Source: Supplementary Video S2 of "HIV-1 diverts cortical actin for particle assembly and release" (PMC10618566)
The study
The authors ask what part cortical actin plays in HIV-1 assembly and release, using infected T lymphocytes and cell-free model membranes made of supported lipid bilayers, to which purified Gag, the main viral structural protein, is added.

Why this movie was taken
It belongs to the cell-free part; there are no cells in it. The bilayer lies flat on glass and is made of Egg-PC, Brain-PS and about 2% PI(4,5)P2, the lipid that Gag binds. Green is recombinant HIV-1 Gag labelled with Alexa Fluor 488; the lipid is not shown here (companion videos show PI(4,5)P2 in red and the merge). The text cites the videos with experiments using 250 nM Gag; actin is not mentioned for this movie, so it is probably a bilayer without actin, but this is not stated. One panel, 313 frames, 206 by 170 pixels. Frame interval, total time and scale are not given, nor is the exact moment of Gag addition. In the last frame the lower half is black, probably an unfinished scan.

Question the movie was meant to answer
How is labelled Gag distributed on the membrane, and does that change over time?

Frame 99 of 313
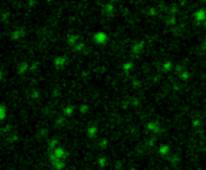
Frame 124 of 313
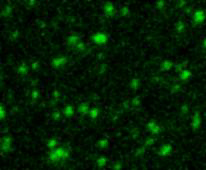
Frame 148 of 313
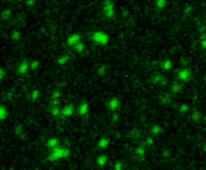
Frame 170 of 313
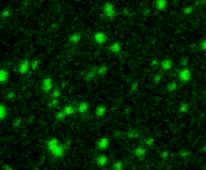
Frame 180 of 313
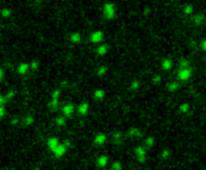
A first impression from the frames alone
Two Gag assemblies appear to go from held to mobile and back to held at a new site. The lower-centre assembly keeps one position in every sheet frame from 99 to about 170. It wanders in different directions at 179-206. From 214 to 312 it sits at a new spot, up and left of the old one, with almost no further movement. The bottom-centre assembly does the same later: fixed to about 214, moving from about 223 to 283, then fixed at a new place from 286. Nearby assemblies do not shift, so stage drift is excluded. The notes describe release of held assemblies but not re-anchoring. Switching suggests anchorage is a reversible state of the assembly-membrane contact, or that mobile assemblies get caught at discrete traps such as bilayer defects or lipid patches (inference).

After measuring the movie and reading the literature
HIV Gag clusters let go and stop again
On a cell-free artificial membrane, two clusters of the HIV shell protein sit still while they grow, then come loose and wander at nearly constant brightness, and finally stop at a new spot where they stay to the end of the movie.

Purified HIV-1 Gag collects on this flat membrane as bright spots from about frame 72, and many stay put while they grow. The first reader saw two come loose and later stop elsewhere. Following every frame confirms both, 2 of 2, in a single recording.

The lower-centre cluster keeps one point to frame 178, with jitter of 0.7 pixel that does not grow with time. From 179 to 211 it wanders with steps of nearly 4 pixels. From 214 to 312 it is fixed again 9 pixels away. Its old and new places are never filled together and brightness is nearly continuous. The bottom cluster repeats this: fixed to 218, mobile to 285, fixed from 286. It touches the image edge at 222-225, the weak link in its identity, and its final rest is seen for only 27 frames. Fixed neighbours exclude drift. The wander is local and less than linear in time, so not simple free diffusion.

What holds the clusters is untested. The lipid PI(4,5)P2 stays with each one through release and stop; Gag signal is 3-4% higher after the stop, which could be less blur or a small gain. First holding places are not random: 25 of 35 had raised lipid signal before any Gag was visible, p = 0.0002. This suggests patches or flaws in the bilayer. Other measurements do not support that for release and re-holding: the new places were unremarkable, the bottom cluster's first place was ordinary, and prior lipid did not predict which clusters leave or when spots appear. I still favour local sticking to the supported membrane, about 65%, over a reversible state of the assembly, about 20%; this is inference.

How common the behaviour is cannot be said: two automatic counts missed the known cases. The companion movies are the same field, so nothing is independently repeated, and without interval or scale no diffusion coefficient can be given.

The source paper counts clusters and measures diffusion of Gag and lipid; Fig. 5 and Supplementary Figs 8-10 do not follow single clusters. The nearest known result is stop-and-go motion of influenza virions on supported bilayers (PMC5047597); plastic beads do likewise (PMC11129298). What is left as new is the same motion in a Gag cluster grown on the membrane, carrying its lipid. It is real and clean, but a new case of a familiar behaviour that may report on the glass-supported membrane more than on HIV. A cushioned bilayer and repeated recordings would decide.

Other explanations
1. Tracking error, one cluster lost and another landed: about 3% for A, about 7% for B (edge contact). For A one bright peak, no double occupancy and continuous brightness speak against it.
2. Drift, focus or splicing: under 2%. References stay put, no duplicated frames.
3. Reversible internal state of the assembly-membrane contact: about 20%. For: reversible, stopping sites carry no prior mark, pre-Gag lipid does not predict which clusters leave. Against: Gag and PIP2 change little at the switches. Not tested directly.
4. Capture by Gag too faint to see at the new site: about 10%. Gag there was at background before arrival (A 22.9 against 23.4 +/- 5.0; B 21.9 against 24.6 +/- 4.4), so only an invisible seed remains possible. The 3-4% brightness rise after stopping could be such a gain, further growth, or less motion blur; not separated.
5. Rolling, or unbinding and rebinding, rather than sliding in the membrane: open, height not measured.
6. Actin: the movie's actin content is not stated; the matching labelled-Gag panel of Fig. 5H is no-actin. Unlikely.

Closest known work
Nearest: PMC5047597 (opened in passages). Influenza virions on supported bilayers show stop-and-go motion; one mobile virus stops at and moves to several places. Same motion and membrane type. Left as new: the object is a Gag/PIP2 cluster grown on the membrane, held first, with its lipid followed through release and stop, 2 cases.
PMC11129298 (passages): plastic beads on supported bilayers, diffusion with periodic immobilisation.
PMC3828148 (passages): SV40 becomes less mobile as it gathers receptors; modelling.
PMC2766258 (passages): Gag sites in cells jump in mobility, read as release; in cells.
PMC10350206 (passages): small myr-Gag complexes tracked on 2% PIP2 bilayers; no held-mobile-held result found in passages read.
PMC5180241 (passages): same group; Gag makes PIP2 clusters, and PIP2 FRAP recovery falls after Gag; no single-cluster tracking found in passages read.

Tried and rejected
- Automatic tracker for B jumped to a neighbour at frame 225, giving a false brightness drop and resting place; replaced by a two-spot fit and checked by eye.
- Field-wide counts of loss and capture: both methods missed the known cases; withdrawn as evidence of frequency.
- New sites already held visible Gag: rejected.
- New sites are PIP2 patches: not supported, four sites.
- Lower pre-Gag PIP2 at sites that lose their cluster: no, p = 0.32.
- First-report statement that B's PIP2 was 157 in all phases: its first phase had not been measured; now measured, 150.6 +/- 4.6.
- One script error, fixed.

